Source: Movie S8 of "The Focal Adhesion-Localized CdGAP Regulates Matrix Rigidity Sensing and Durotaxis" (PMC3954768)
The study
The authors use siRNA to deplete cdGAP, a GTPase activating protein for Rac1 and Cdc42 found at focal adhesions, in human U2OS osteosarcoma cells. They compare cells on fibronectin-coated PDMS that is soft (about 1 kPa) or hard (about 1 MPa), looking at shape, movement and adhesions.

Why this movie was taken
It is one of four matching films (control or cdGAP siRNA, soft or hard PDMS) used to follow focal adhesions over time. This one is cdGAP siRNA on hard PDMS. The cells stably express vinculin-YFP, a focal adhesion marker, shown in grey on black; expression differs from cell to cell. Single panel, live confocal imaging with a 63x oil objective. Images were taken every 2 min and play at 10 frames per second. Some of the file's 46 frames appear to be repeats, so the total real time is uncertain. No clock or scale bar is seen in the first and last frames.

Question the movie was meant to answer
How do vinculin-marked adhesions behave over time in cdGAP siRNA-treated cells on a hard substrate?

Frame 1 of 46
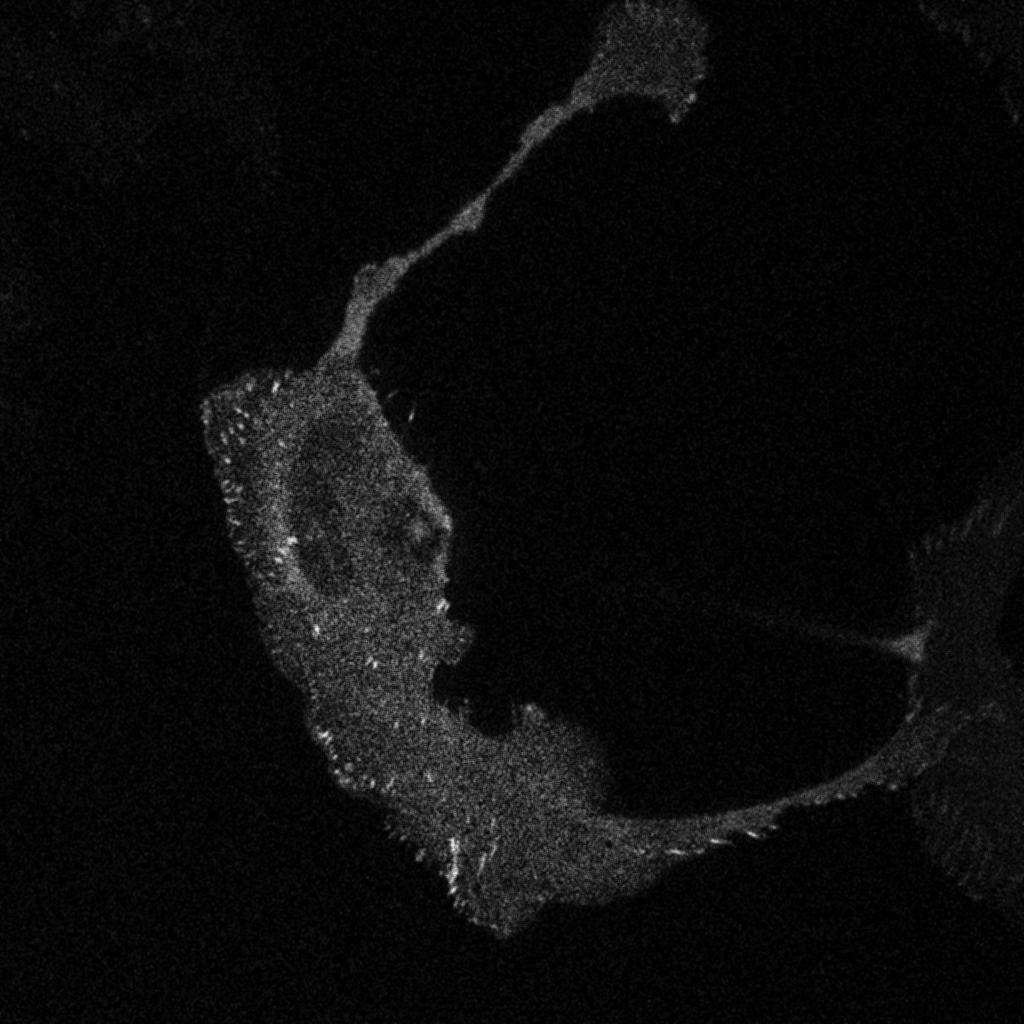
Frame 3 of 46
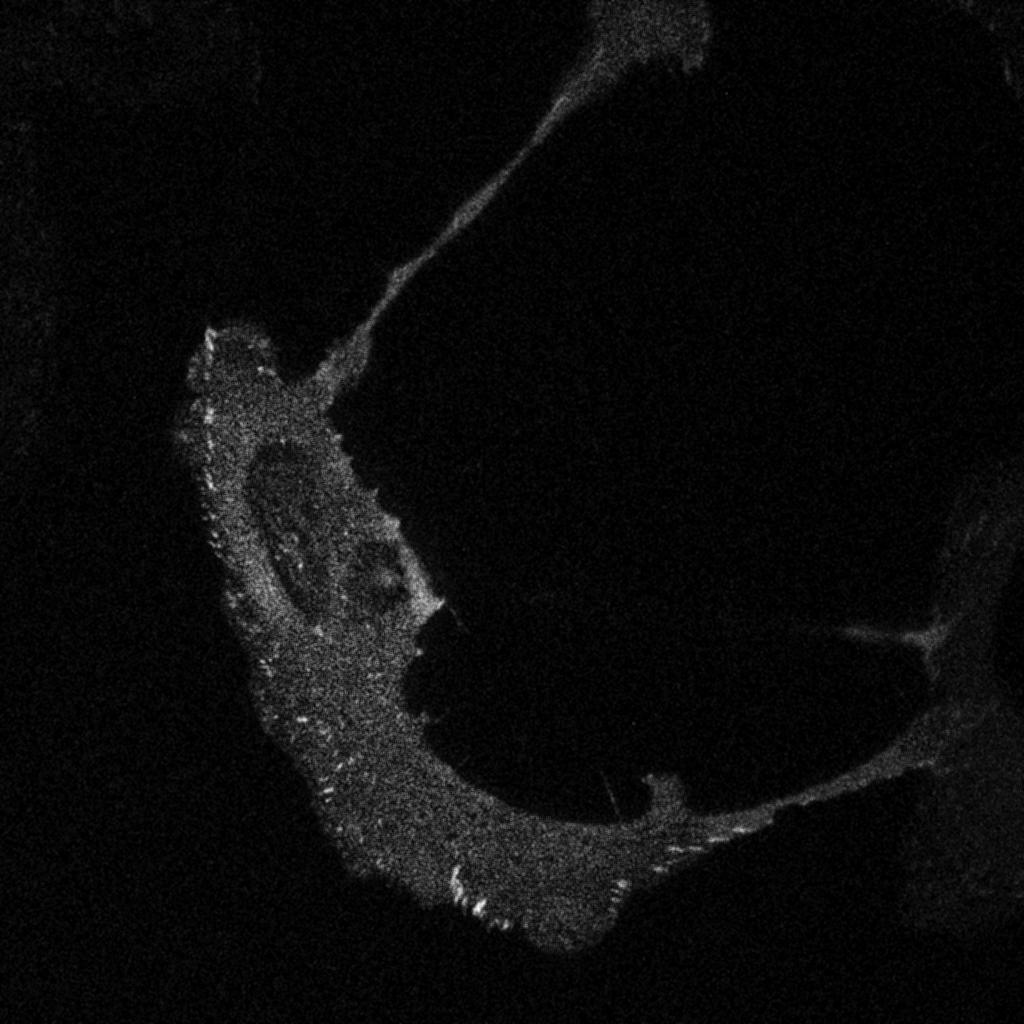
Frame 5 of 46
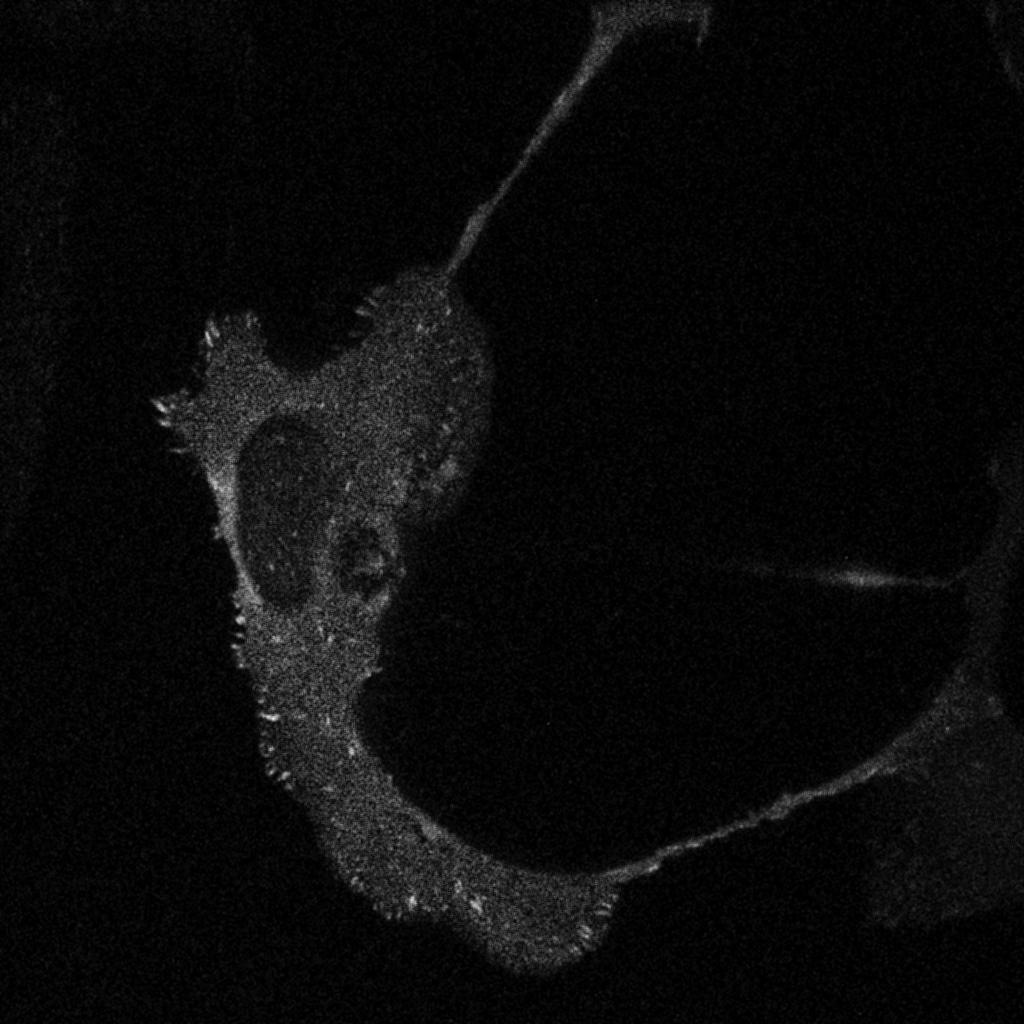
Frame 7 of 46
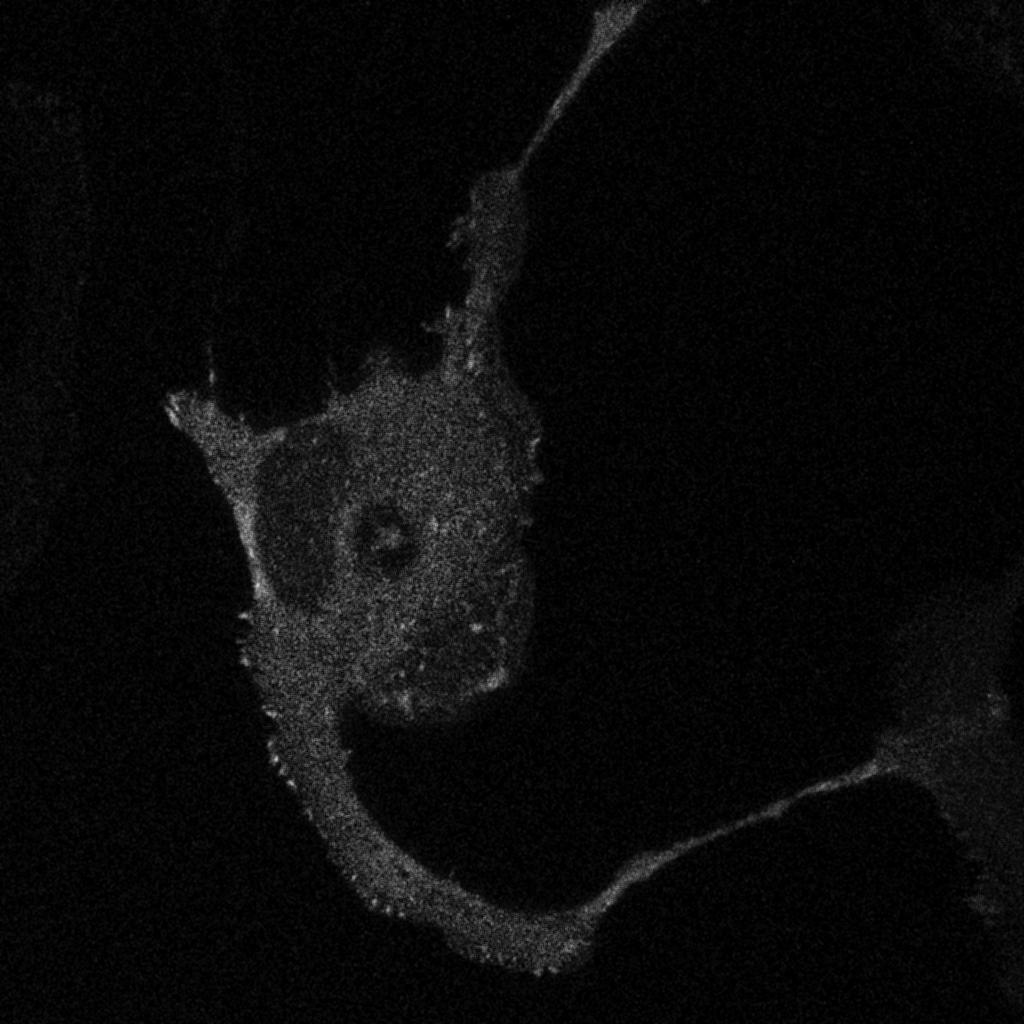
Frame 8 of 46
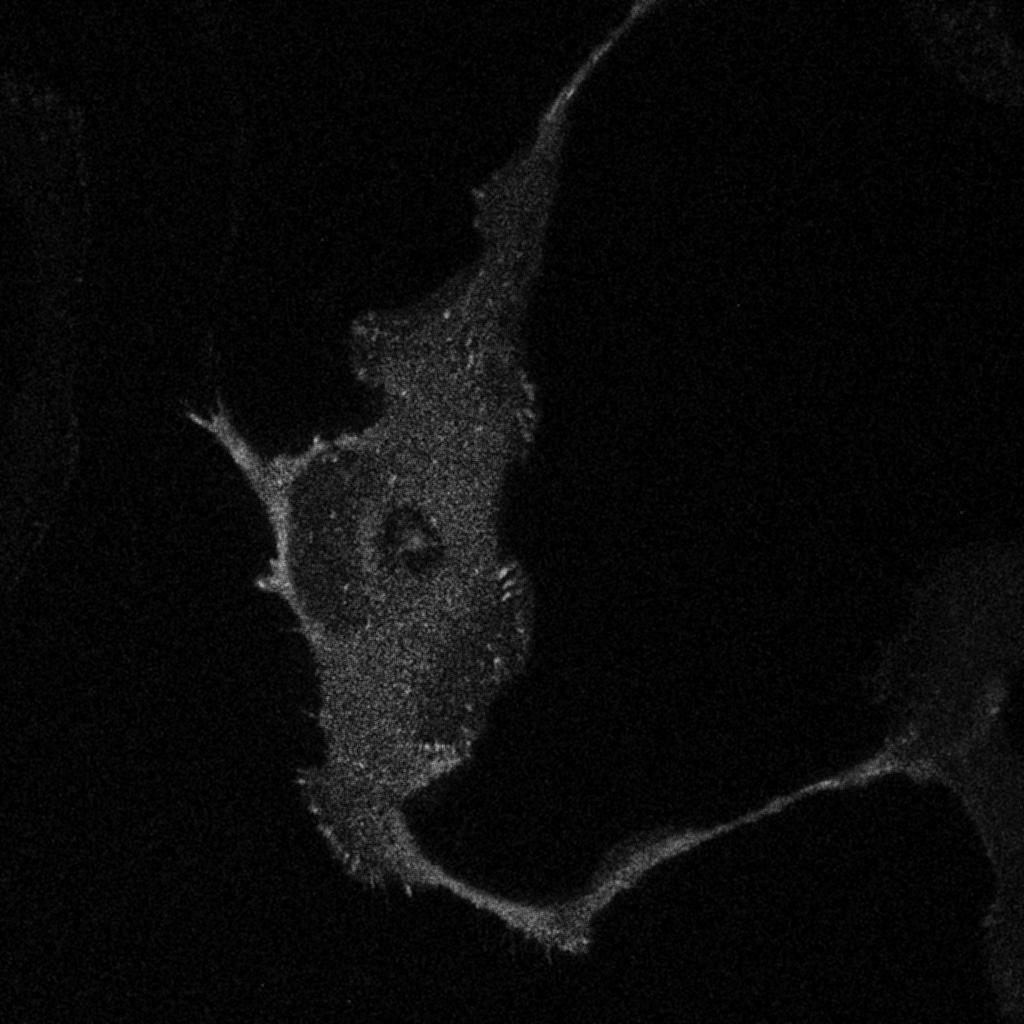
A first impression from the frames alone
The cell makes a round trip and returns close to its starting place and shape before leaving. The nucleus moves toward the concave side through about frames 7-14, by roughly a nuclear length. It is brought back by the outer-margin front, and by frames 26-27 it lies close to where it began. The outline also recurs: frames 26-27 resemble frames 3-4, with an adhesion-rich outer corner, a thin strand, a rounded lobe budding at the strand's base and a cord on the arm side. Much of the early front switching therefore behaves like an oscillation rather than net migration, and lasting displacement begins only after the arm-side tail is lost (frames 27-28). This qualifies the summary's idea that fronts simply displace the cell: two anchored extensions may act as a tether with competing fronts between them. Any link to excess Rac1 or Cdc42 activity is a guess.

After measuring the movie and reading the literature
Nucleus loops once and passes its starting place
In one cdGAP-depleted cell the nucleus travels about one nucleus length away, loops back past its starting place once and then leaves, but the cell's inner arrangement does not return, and the paper already plots looping paths of this kind.

Not tested: front-switching rate, tether force, and whether return is more common after knockdown. What follows rests on one loop in one cell.

The nucleus of this cdGAP-depleted cell on hard PDMS moved up to 190 px from its first position, about one nuclear length, by frame 14. It lay 18-21 px from the start at frames 26-27, then left, reaching 271 px by frame 34. Frames are all distinct. Where adhesions could be matched they shift 0-3 px per frame, with a small upward bias, and frames 9-16 could not be checked; start and peak positions were placed by hand. So the return is real to a few tens of pixels.

The cell that came back was arranged differently. An inclusion beside the nucleus ended about 145 px from its first place, and the line joining them had turned about 110 degrees. Outline overlap with frames 3-4 is above typical for this film, but frame 26 fits frame 1 better and frame 27 fits frames 15-16 better.

Oscillation is not shown. There is one open loop, and its direction correlation only returns to zero within the 13 lags computed.

Measurements against my reading: a random walk made from the cell's own steps gives such an excursion and return in about 5% of runs, and typically wanders farther. That leaves room for confinement or one-handed turning, though the event was picked after it was seen.

Tethering is weak. A broad outer protrusion makes the return, and the exit lobe is present at frame 26, before the tail has shortened at frame 28. In S7 a knockdown nucleus moves off with its tail still attached, although it had turned back at about the time another strand was lost. One S2 control cell with two attached ends advances without returning, although its nucleus slides into one arm and back. Partial returns occur in 2 of 2 nuclei tracked in S7 and 1 cell followed in S4; 3 cells in S5 and S6 mostly stay put, by eye. These numbers are too few to compare conditions. Contact with the dim neighbour is an untested rival.

The paper plots looping knockdown tracks in Fig 1D and 4B and lower directionality in Fig 4C, but does not discuss this cell. PMC5436877 describes repeated antiphase fronts in melanoma cells; repeated cycles are missing here.

Conclusion: most likely an ordinary looping track with changing fronts. Cause, including Rac1, is inferred. Real time per frame is uncertain.

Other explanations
Tethering by two extensions (about 14% as main cause; cutting a tether cannot be done on film). For: strands at top and arm side last through the loop and the tail goes as the nucleus leaves; the cell stays nearer its start than the random-walk model; in S7 the nucleus turns back at frame 25, about when a lower-right strand is lost (strand seen at 25, gone at 28). Against: the return comes with a broad adhesion-rich outer protrusion, frames 15-23; the strands remodel; the exit lobe precedes tail shortening; the S7 nucleus moves off at frames 37-46 with its long left tail still attached; in 1 of 1 S2 control cell with two attached ends there is no return of the body.

Contact with the dim right-hand neighbour (about 10%, untested). For: overlap at about frames 12-18, reversal at 13-14. One encounter only.

True oscillation (about 5%). For: recurring top corner. Against: 1 cycle, rotated interior, better shape matches elsewhere.

Stage drift or splice as the whole effect (about 1%). Against: distinct frames and small adhesion shifts; shifts at frames 9-16 could not be checked.

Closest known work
PMC3954768 (source, opened): nearest. Same cells and knockdown, looping tracks and reduced directionality. Left as new: only that this one cell's loop passed near its start while two extensions were present.

PMC5436877 (opened at passages): melanoma cells on post arrays are persistent, random or oscillatory, with two competing lamellipodia out of phase, modelled as competition for limited Rac and Rho. Same: competing fronts. Differs: repeated antiphase cycles on one axis, other cells and substrate; here one open loop.

PMC4179493 (not opened, abstract only): linear migration needs Rac1 damped off-axis. A lead, not a test.

PMC7380942 (not opened, abstract only): Rac1/Rho oscillations at the front. A lead only.

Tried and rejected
First outline masks merged the dim neighbour; redone with a higher threshold and opening, still sensitive to how much of each arm is kept. Automatic nuclear outlines failed in 19 of 34 frames. The tracker failed on S6, so control stillness is by eye; S7 positions at frames 31-36 may include tracker jumps. Drift test unusable at steps 7-8 and 9-16. The random-walk test is post hoc and went against plain random turning. Front-switch rate and edge velocity were not measured in any movie; period cannot be measured from one cycle.

